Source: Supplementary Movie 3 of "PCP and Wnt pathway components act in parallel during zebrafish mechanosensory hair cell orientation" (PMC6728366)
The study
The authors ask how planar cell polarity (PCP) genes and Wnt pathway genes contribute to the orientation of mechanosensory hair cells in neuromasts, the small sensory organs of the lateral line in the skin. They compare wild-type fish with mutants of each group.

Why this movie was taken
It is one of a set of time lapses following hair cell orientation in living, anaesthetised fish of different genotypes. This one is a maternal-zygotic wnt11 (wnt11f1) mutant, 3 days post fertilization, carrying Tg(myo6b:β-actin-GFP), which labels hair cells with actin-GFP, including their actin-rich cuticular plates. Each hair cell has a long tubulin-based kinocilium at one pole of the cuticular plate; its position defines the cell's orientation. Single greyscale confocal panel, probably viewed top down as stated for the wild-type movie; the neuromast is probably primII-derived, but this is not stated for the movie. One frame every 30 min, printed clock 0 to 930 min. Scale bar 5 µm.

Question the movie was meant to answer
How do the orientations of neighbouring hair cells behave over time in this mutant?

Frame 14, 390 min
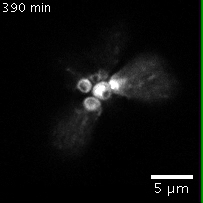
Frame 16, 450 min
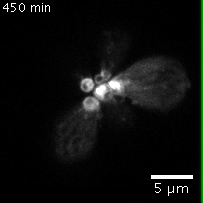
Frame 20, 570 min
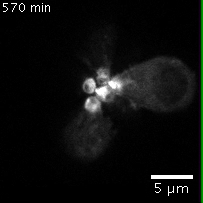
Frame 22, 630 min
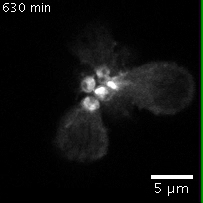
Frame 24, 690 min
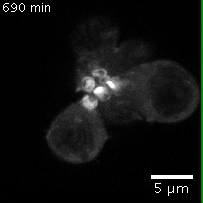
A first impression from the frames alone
The youngest pair exchanges places over about seven hours, stalling and then speeding up. Seen: the line joining the two small apices turns by very roughly 120° in one sense. It slows near 570-630 min, then makes its biggest swing between 630 and 690 min, while the joining lines of the older pairs move much less. Known, as cited in the notes: wild-type sibling exchange averages about 75 min and is prolonged in vangl2 mutants [PMC7806267]. Inference: exchange may start but lack sustained drive without Wnt11f1, or the crowded site between two older cells may jam it until a junction gives way. The stop-go course fits a barrier being overcome better than constant slow rotation.

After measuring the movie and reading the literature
Young hair-cell tips slowly swing past each other
In one pair of young sensory cells in one wnt11f1 mutant fish, the actin-rich tips turned about 115–127 degrees around each other over seven hours, but the reported stall followed by a sprint is within measurement error and no link to the missing gene is shown.

Lateral line hair cells are born as sister pairs, and about half swap places soon after division. The first reader thought the youngest pair in a wnt11f1 mutant did this very slowly, with a stall and then a burst. First, the limits: this is one pair in one fish, and birth, nuclei, depth and crowded wild-type sites could not be tested.

The turn is real. Two small actin rings appear above the mature pair at 360 min and can be followed without a break. Between frames 14 and 29 the line joining them turns 116-127° in one sense, by hand, edge fit and dark-hole position. The mature pair shifts by at most 14° and the second pair turns about 24° the other way, so drift is excluded. The two rings make nearly equal and opposite net shifts, though their step-by-step movements are not anticorrelated. The turn falls short of 180°.

The stop-go timing does not survive measurement. Angle methods differ with an SD of 6°, and steady turning at 10° per frame with such noise gives an equal pause in more than half of simulations; with 4° noise this falls to 12-20%. Dark-hole angles show at most a one-frame pause. At 630 min, where the burst would start, brightness and visible cell bodies change too.

None of three young pairs in the wild-type and vangl2 movies turned like this, nor did the mutant's second pair early on. With about 40% of pairs never rearranging, that cannot tie slowness to the mutant.

The authors tested the mutant in other recordings: 58.8% of pairs rearrange against 60.8%, and duration does not differ significantly, p=0.21. The plotted mutant median is higher, so a modest effect remains possible. Our pair lasts longer than their longest case, about 290 min, but was timed on apices. Fig. 4e draws the pair in two arrangements without comment.

Published rotations occur soon after birth, with an average Roll of 75 min, longer in vangl2. What is left as unusual is that formed rings move for hours. One ring, first facing away from its partner, ends facing it (121-180° off early, 5-25° late). Its own dark pole turned as well, and bright neighbours may bias this.

My judgement: a late, incomplete case of a known behaviour, about 60% likely, with passive rearrangement the main rival. Neither lost Wnt drive nor a released jam is supported. Membrane and nuclear imaging every few minutes from division, in mutant and wild type, would settle it.

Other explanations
1) Passive apical rearrangement as plates enlarge and the organ fills (about 25%). FOR: plates grow; the second pair also turns about 24°; steps of A and B are uncorrelated. AGAINST: 116°+ is far more than any other pair measured; net shifts mirror each other.
2) Apices catching up after deeper bodies had already exchanged (about 10%). FOR: in PMC7806267 protrusion tips pivot at the surface while cells roll. Untested: young bodies are dim and leave the plane.
3) Tilt, depth change or swapped identities (about 5%). FOR: field jump at 630 min. AGAINST: the turn is under way before it and continues after; rings stay distinct; older pairs stay put.
Mechanisms proposed by the first reader, separate from the list above: a jam released at 630 min has no positive evidence, since the pause is within noise and the burst meets the depth jump, but 30 min sampling cannot exclude it. Loss of drive without Wnt11f1 has no mutant-specific evidence: 1 pair, 1 fish.

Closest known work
PMC10259515 (opened; nearest): rotations in wild type, emx2 and notch1a mutants. Same: siblings rotate about their centre; ≥90° counts as inversion; about half invert; motion wobbles. Differs: from birth, at cell outlines, onset about 100 min; no wnt11f1 and no movement of formed actin plates in the passages read.
PMC7806267 (opened): Rock (90 min) and Roll (75 min); Roll longer in vangl2; tips pivot at the surface; exchange precedes bundle establishment; same reporter. Differs: no wnt11f1; here formed rings move for hours.
PMC6728366 (source, opened): rearrangement not significantly changed in this mutant.
Mirkovic et al. 2012: known only through citations, not opened.
Left as new: hours-long movement of formed apical rings in 1 pair, with one plate changing from facing away from its partner to facing it.

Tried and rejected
Stall and burst: unproven after a constant-rate simulation, a third angle measure, and the 630 min field jump. Whole-organ rotation: rejected using the two older pairs. Identity swap: rejected by frame-by-frame ring tracking. My earlier idea that ring B holds its orientation in the tissue: rejected, its dark pole also turns about 70°. Stepwise anticorrelation of A and B as proof of mutual rotation: came out against. Polarity of A: too scattered. Edge fits after frame 25 drift outward (11-13 px), so hand centres are preferred there.

